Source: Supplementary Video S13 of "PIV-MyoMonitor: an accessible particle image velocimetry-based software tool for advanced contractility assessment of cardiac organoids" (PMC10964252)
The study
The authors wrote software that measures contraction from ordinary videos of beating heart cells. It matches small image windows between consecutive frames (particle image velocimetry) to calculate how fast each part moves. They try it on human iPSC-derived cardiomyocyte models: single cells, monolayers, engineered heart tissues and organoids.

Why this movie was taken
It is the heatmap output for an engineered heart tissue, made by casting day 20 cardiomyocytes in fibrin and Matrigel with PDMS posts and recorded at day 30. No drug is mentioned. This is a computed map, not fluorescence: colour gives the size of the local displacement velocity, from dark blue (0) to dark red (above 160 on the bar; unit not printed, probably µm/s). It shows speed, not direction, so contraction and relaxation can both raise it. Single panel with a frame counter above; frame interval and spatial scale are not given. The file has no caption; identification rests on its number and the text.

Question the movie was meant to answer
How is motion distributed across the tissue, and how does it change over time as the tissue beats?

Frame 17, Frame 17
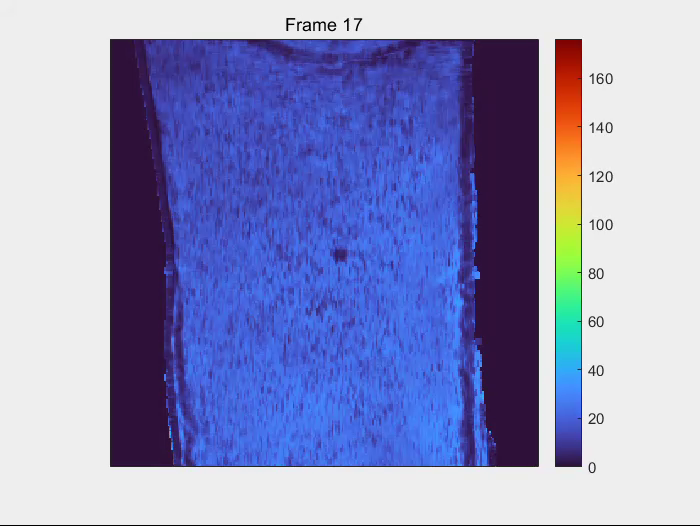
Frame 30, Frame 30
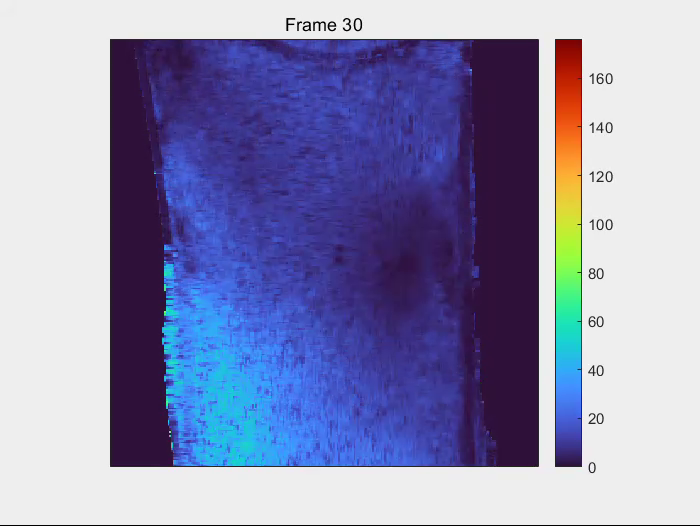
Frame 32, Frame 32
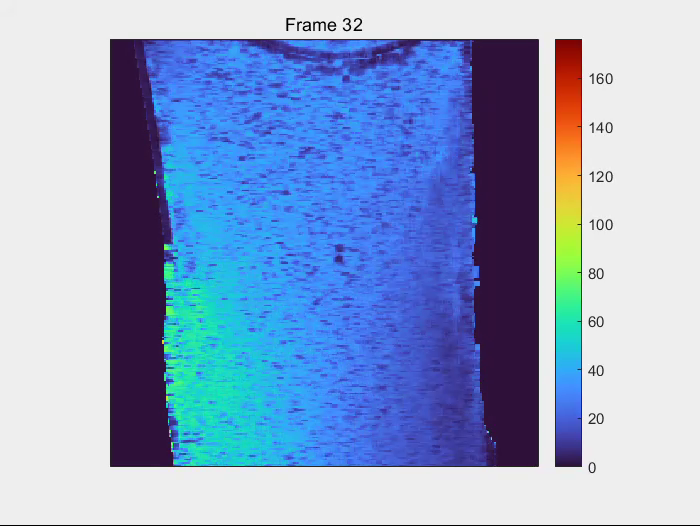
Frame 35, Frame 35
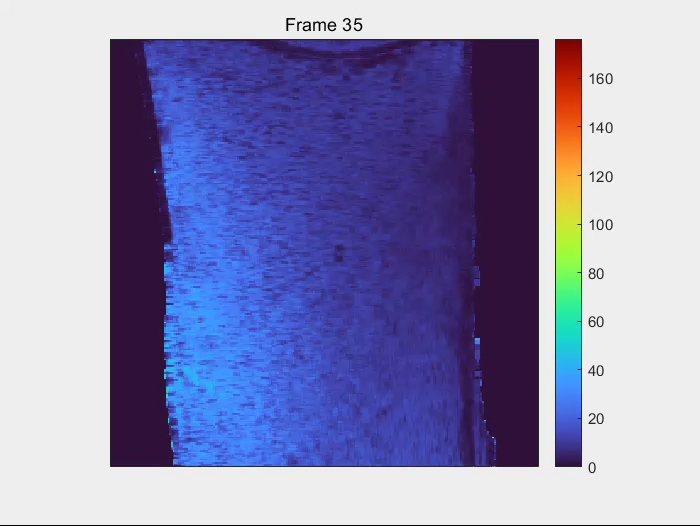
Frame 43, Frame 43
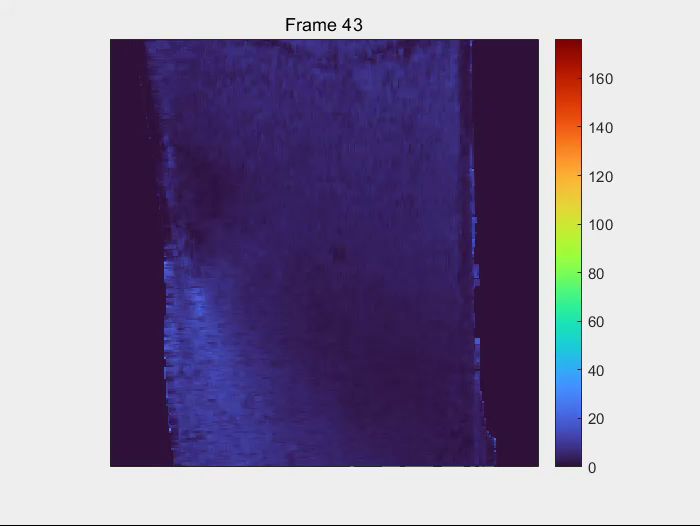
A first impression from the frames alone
The muscle shrinks along both visible axes, and more across than along. Frames 9 and 57 show two far-end flanks moving around a nearly still patch while tissue at the curved boundary moves fast. The notes' companion-video measurements give about 0.9% narrowing but only 0.5% lengthwise shortening, in two beats. Muscle keeps nearly constant volume, so a strip of purely lengthwise fibres that shortens should widen or thicken, not narrow more than it shortens. Inference: many cardiomyocytes may pull across or obliquely, for example around the post, and the tissue would thicken by about 1.4% if volume is conserved. Alternatively the strip may roll, arch or move in focus. A standard length or post readout would miss the larger component of the deformation.

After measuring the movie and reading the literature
Narrowing heart tissue is an inside-only effect
In all five beats of one lab-grown heart-muscle strip the speckled middle draws together sideways by about 1%, but the strip's outer edges do not close in (they move about 0.25% apart), so the strip as a whole does not get narrower; why the middle and the edges part company was not tested.

The cause of this motion is untested: there is no side view or sarcomere stain, and there is one tissue with five beats. What can be settled is whether the strip narrows.

A strip of muscle that shortens lengthwise should widen or thicken. The first reader saw flanks closing on a still patch and cited measurements in which the strip narrowed more than it shortened, suggesting cells that pull sideways.

The speed map has no direction, so I measured Video12, the images of the same tissue, which match the heatmap frame for frame. Registered to rest, the interior narrows about 1.07% and shortens 0.84% in 5 of 5 beats, with resting frames near zero and a synthetic deformation recovered. The flanks do converge on a still patch. So the observation holds for the texture in the middle.

It fails for the strip. A 1% narrowing would bring the edges about 3 pixels closer. Instead the outline widens about 0.25% in 5 of 5 beats, and the same measurement reads -1.0% on an image artificially narrowed by 1%. Sideways displacement is near zero at both edges and peaks at about 2 pixels rightward a quarter of the way in. The interior box starts near that crest and omits most of the opposite gradient in the left margin, which re-expands by 1.7-2.4 pixels in all 20 band-beats. A wider box reads -0.07%.

The in-focus layer therefore moves relative to the outline. Roll about the long axis or shear through the depth is my leading guess, at about 0.45, because a hump plus a linear term fits better than uniform narrowing (R2 0.80 against 0.26). Evidence against it is substantial: the hump is lopsided, the left outline itself moves later by about a pixel, and sharpness rises equally at left, centre and right where roll predicts opposite changes. Sideways slide and convergence rise together (r 0.96), so timing does not separate them. An inner layer shortening sideways and stretching a passive margin remains possible, although the right margin hardly stretches.

Transverse fibres narrowing the whole strip are not supported; in an inner layer they are not excluded. Published strips of this type have mainly lengthwise cells (PMC3197640).

The source paper reports averaged speed, wave-like motion and diagonal propagation; Fig. 5, which also cites Video S13, shows an organoid. Later work describes lateral modes and warns about projected motion (PMC13492994). What remains new is modest: interior and outline disagree in one strip, and interior sideways motion starts two frames before shortening in 5 of 5 beats.

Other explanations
(1) Whole-strip narrowing by transverse or oblique cells: 0.05-0.1. For: interior convergence, leading by 2 frames, 5 of 5 beats. Against: outline does not narrow in 0 of 5 beats; strips of this type are reported with predominantly longitudinal cells (PMC3197640).
(2) An inner or surface layer that shortens sideways while a margin is passively stretched: 0.25. For: steep opposite strain in the left margin in 20 of 20 band-beats; uniform focus change. Against: right margin shows almost none (-0.02 to +0.43 px). Not excluded; transverse-pulling cells in the interior layer therefore remain possible.
(3) Focus or magnification change: 0.05. For: interior sharpens 3-5% and darkens about 4% in contraction at matched speed, so focus, thickness or exposure does change. Against: a magnification change would narrow the outline too.
(4) Overlay or tracking bias: 0.05. For: vectors are drawn on the images; dense flow failed in the left margin. Against: resting frames with overlay read near zero, controls recover known warps, two methods agree.
The remainder is an unidentified cause.

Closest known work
Nearest, PMC13492994 (opened, passages): principal components of cardiac microbundle displacement; PC1 'global isotropic contraction', PC2 'lateral deformation', higher ones twisting; warns that 2D imaging gives projected motion. Same: lateral with axial motion, and the caveat. Left as new: only the measured disagreement between interior texture and outline in one strip, plus the 2-frame lead.
PMC10965069 (opened, passages): subdomain strain from brightfield, with regions of extension; no interior-outline comparison in passages read.
PMC3197640 (opened, passages): human fibrin strips, predominantly longitudinal cells; no strain.
PMC9009597 (opened, passages): force and compaction; no beat-by-beat width in passages read.
PMC6895104 (search result only): image correlation of beating cardiomyocytes.

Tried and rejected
Dense optical flow (ILK) diverged in the left margin (values above 20 px); its cross-width profile and roll fit were discarded for windowed registration and correlation. Splitting sideways slide from convergence did not separate two mechanisms (r 0.96). Opposite left-right focus change, predicted by roll, was not found (a sigma 0.7 blur control lowers the measure to 0.91, so changes of this size are detectable). Small-window strains are noisy, up to +3.8% at lower left, and not interpreted singly. The 1.4% thickening was not adopted because its narrowing term fails for the whole strip.

